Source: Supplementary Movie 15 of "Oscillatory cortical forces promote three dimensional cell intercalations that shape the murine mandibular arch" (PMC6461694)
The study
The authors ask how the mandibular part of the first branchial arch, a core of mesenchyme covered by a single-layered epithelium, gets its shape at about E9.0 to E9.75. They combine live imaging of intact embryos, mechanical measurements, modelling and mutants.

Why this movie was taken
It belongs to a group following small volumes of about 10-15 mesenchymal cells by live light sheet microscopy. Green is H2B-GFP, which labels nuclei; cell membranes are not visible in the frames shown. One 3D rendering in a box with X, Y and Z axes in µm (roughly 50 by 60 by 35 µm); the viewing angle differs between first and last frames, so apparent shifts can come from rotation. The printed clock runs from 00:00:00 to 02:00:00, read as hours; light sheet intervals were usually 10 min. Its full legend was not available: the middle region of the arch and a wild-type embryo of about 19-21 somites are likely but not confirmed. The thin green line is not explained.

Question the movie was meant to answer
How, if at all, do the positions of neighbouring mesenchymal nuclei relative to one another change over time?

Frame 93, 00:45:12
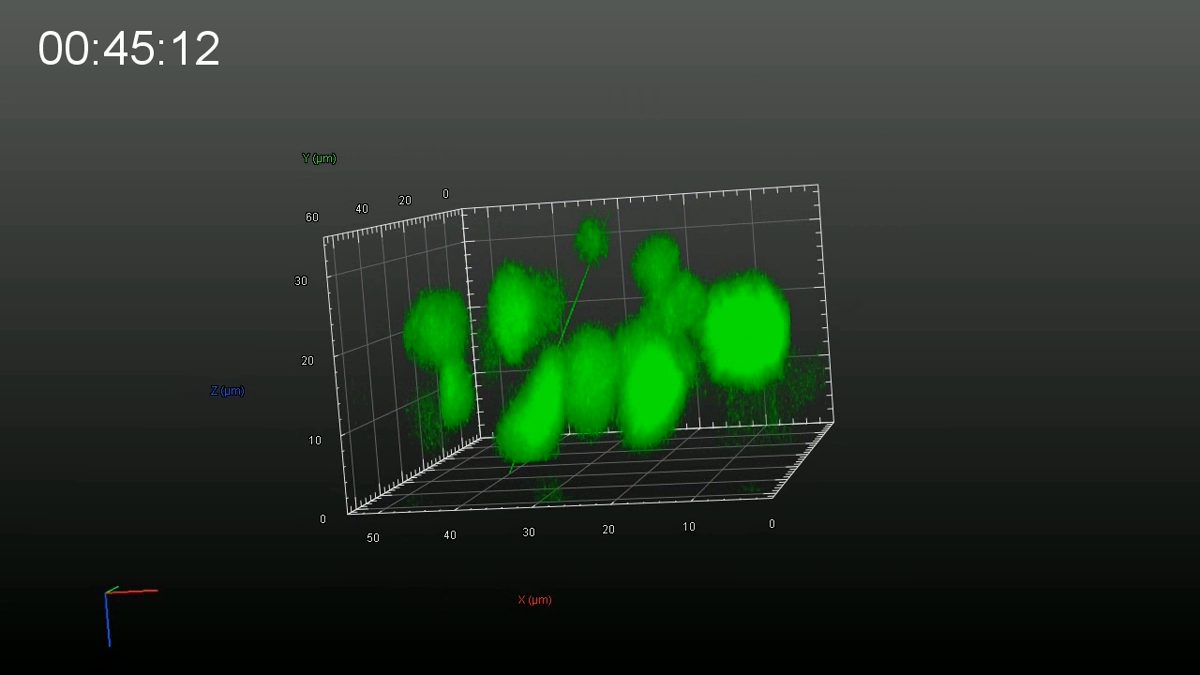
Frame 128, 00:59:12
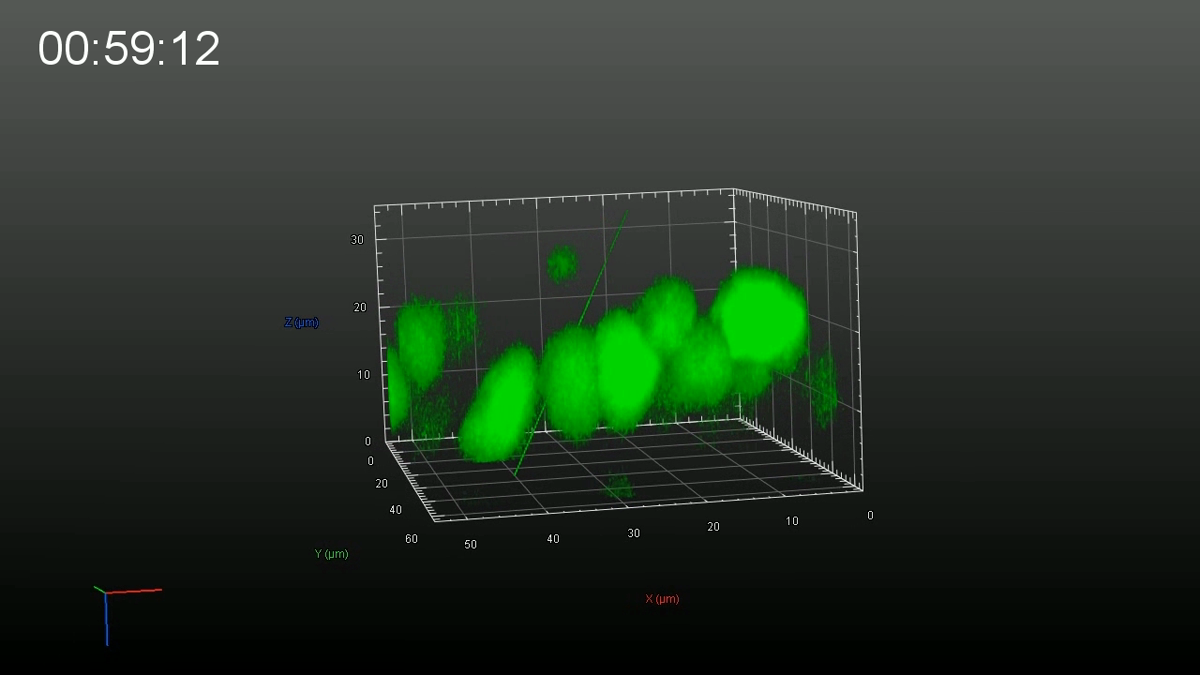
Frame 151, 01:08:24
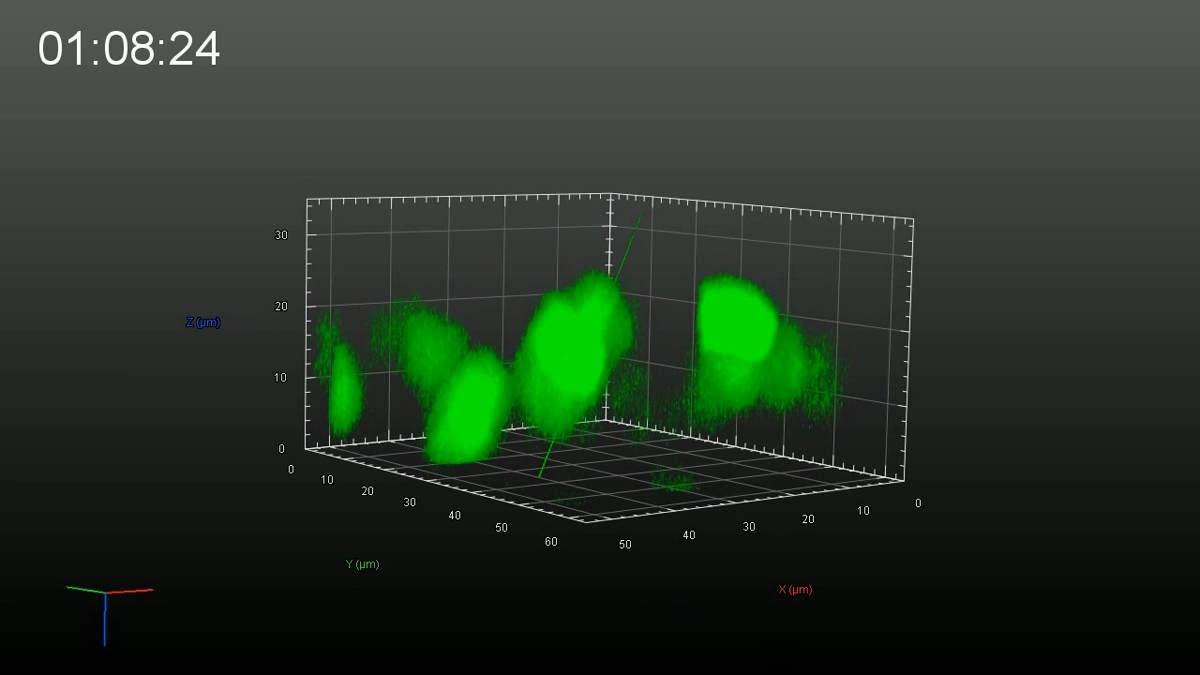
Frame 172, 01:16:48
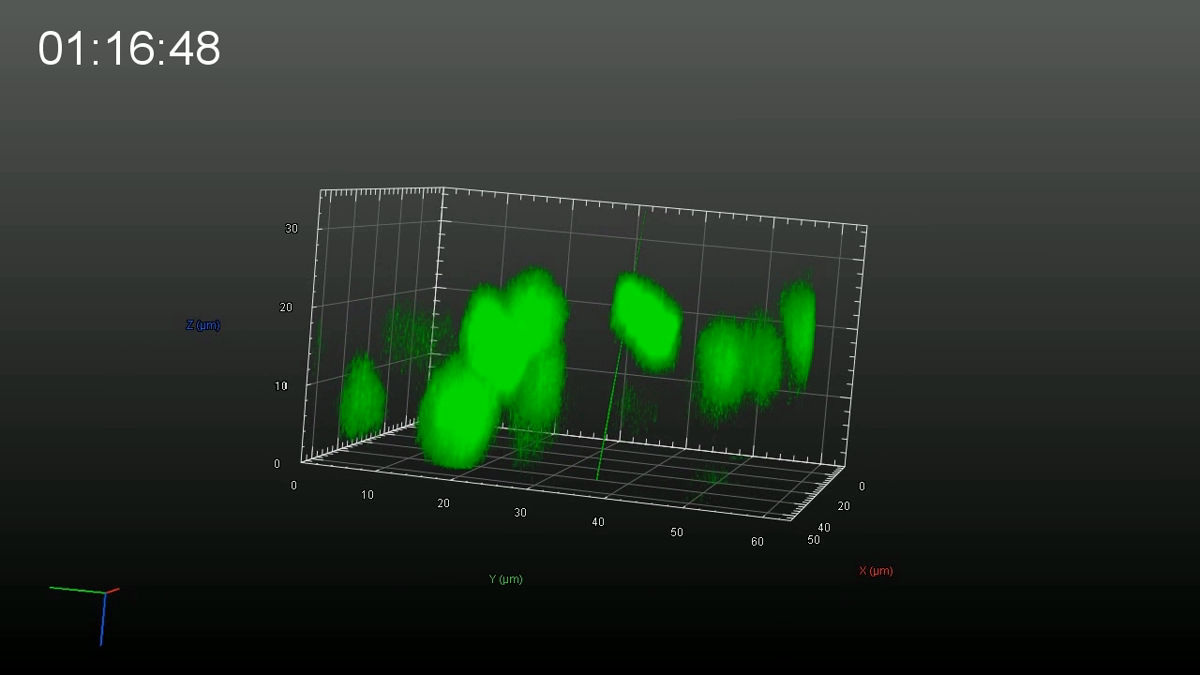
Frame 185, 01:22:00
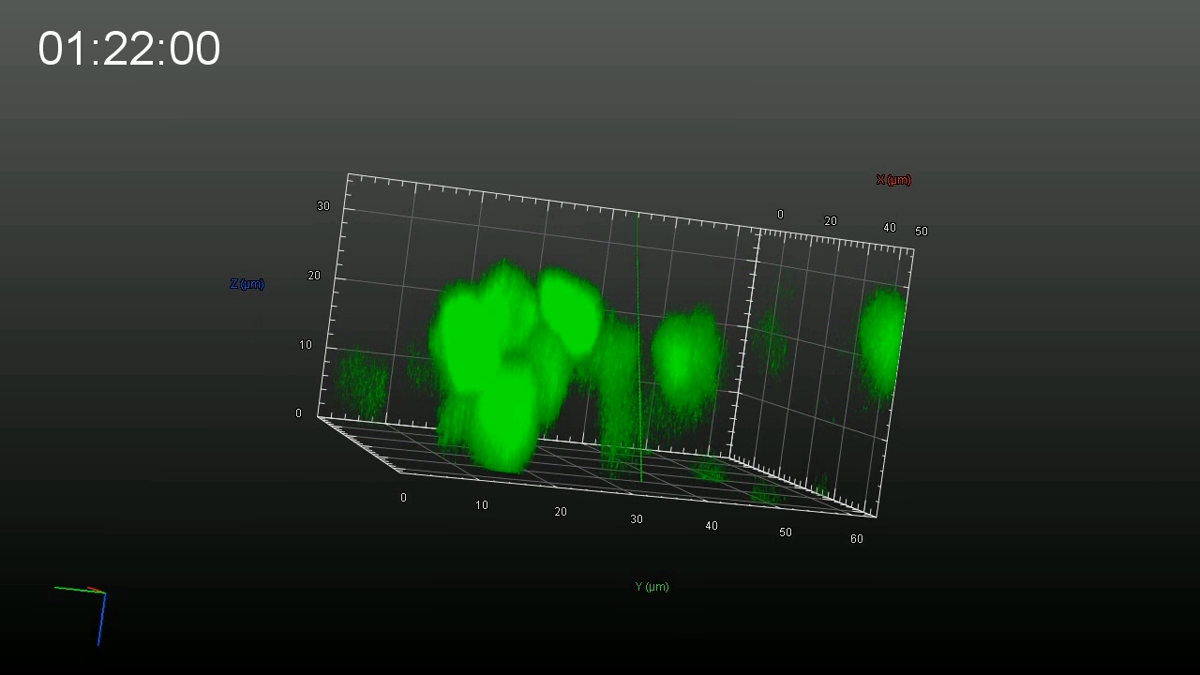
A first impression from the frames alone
One cell's nucleus rises out of a level row of three, relative to neighbours on both sides. Seen: at the start the bright, dim middle and oblique nuclei sit side by side at similar height. By about 00:52-00:59, under a nearly still view, they form a rising staircase. The bright nucleus ends about 6 µm higher relative to both the oblique and the large nucleus (note estimates), with most of the change between about 00:44 and 01:16. Part of this comes from the flanking nuclei sinking in the box, so the relative displacement is the robust quantity. Inference: shared drift cannot change relative height, and a simple tilt of the row would not obviously make both flanks fall relative to the cell between them. This could be an early out-of-plane step of three-dimensional intercalation, local buckling under lateral compression, or a nucleus moving inside a stationary cell. No contact change is shown and the row order survives.

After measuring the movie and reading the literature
A jaw-arch nucleus rises past its neighbours
In one movie of the embryonic mouse jaw arch, one bright nucleus gains about 6 µm in height on the two nuclei at the ends of its row, which fits the cell intercalation the authors already describe for this movie but could also be the small group turning as a block.

The embryonic mouse jaw arch is a core of mesenchyme that narrows as it lengthens. This movie follows a handful of nuclei in its middle region. The first reader noticed that a bright nucleus, at first level with its row, ends higher than its neighbours on both sides.

The relative rise is real, in this one nucleus. Because the rendering rotates, I fitted a perspective camera to the drawn box and triangulated hand-marked nuclei. The bright nucleus goes from 1-2 µm to 7.7 µm above the oblique one, and from 8-9 µm to 2.5 µm below the large one, with errors near 1 µm. With the camera still, its core climbs 14 pixels while the oblique core moves 2 pixels the other way.

What the rise means cannot be decided here. The reader's own refutation test was a single rigid rotation. A rigid fit to the four nuclei of the row, with a 34° turn, leaves 1.9 µm of error, no more than the measurement noise (p=0.86). Predicting the bright nucleus from the others leaves an excess rise of 2.8 to 4.6 µm, always upward but within error. Depth is poorly measured, so the test is weak: it neither proves a turn nor excludes one. The upper nucleus failing to rise speaks mildly against a turn.

Other results also narrow the claim. In the still window the large nucleus climbs too. The jump at frame 130 is mostly two bright nuclei fusing on screen. The dim middle nucleus probably rises as well. Row order is kept. The clock and the stated 10-minute interval disagree. There is no membrane label, so neighbour exchange and nuclear movement inside a cell are untested.

The paper already reports the phenomenon. Its legend says that in this movie one central nucleus intercalated along its long axis, perpendicular to growth, with the view turning about the rostrocaudal axis. Displacement along that axis is what I measured; that it is the same nucleus is my inference. The text, Fig. 3c-d and Supplementary Fig. 3B-C describe and count such events: 30 of 48 middle groups against 2 of 44 distal ones. By eye, Movies 14 and 16 show similar events, but distal Movie 17 also shows sliding.

What remains is a caution: in this example a finished neighbour exchange is not visible, as a reviewer's warning about nuclei without membranes anticipated. I score it as ordinary.

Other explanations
(1) The group turning as a block, about 25%. For: one rigid fit to L, B, M, O between frames 90-99 and 208-218 needs a 34° turn and leaves 1.9 µm rms, no more than noise (p=0.86); with D, 20° and 3.1 µm (p=0.66). Predicting B from the others leaves z +2.8±2.8 µm (L, M, O, D) or +4.6±2.7 (L, O, D), both 95% ranges including zero. For the earlier interval the residual is +1.6 to +1.8 µm, also not significant. Against, weakly: all z residuals are positive, and U, on B's side of the L-O line, does not rise while B gains 2.8 µm on it. The test has little power, since depth error is about 3 µm. (2) Buckling or shear of the row without neighbour exchange, about 17%: kept order, conserved B-O distance, M rising. (3) Nucleus moving inside a still cell, about 6%: untestable without membranes. (4) Rendering artefact for the net change, about 2%: against it, agreeing clean views and the still-camera window; merging does explain the frame-130 jump. Drift is real but cancels in relative heights.

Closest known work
PMC6461694 (opened, the source): same movie, tissue and motion, called intercalation. Left as new: only a measured relative height and the caution that order is kept and a rigid turn is not excluded. PMC10247533 (passages read): rosettes in mouse axial mesoderm intercalating collectively into a surface epithelium; different tissue and unit. Four searches brought up no other live study of single arch mesenchymal nuclei intercalating.

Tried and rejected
Rigid-body test run: came out against a significant private movement of B. Affine test not run: too few nuclei, nearly on a line. Space carving failed: too little parallax. Frames 258-280 dropped: 10-34 px triangulation errors and failed overlay; the claim that no new volume appears after 240 is therefore only suggestive. U in the last group of a check was misassigned (B-U 50 µm) and is ignored. Step at frame 130 rejected as mostly a merge. My earlier statement that rotation was disfavoured at 5% is withdrawn.

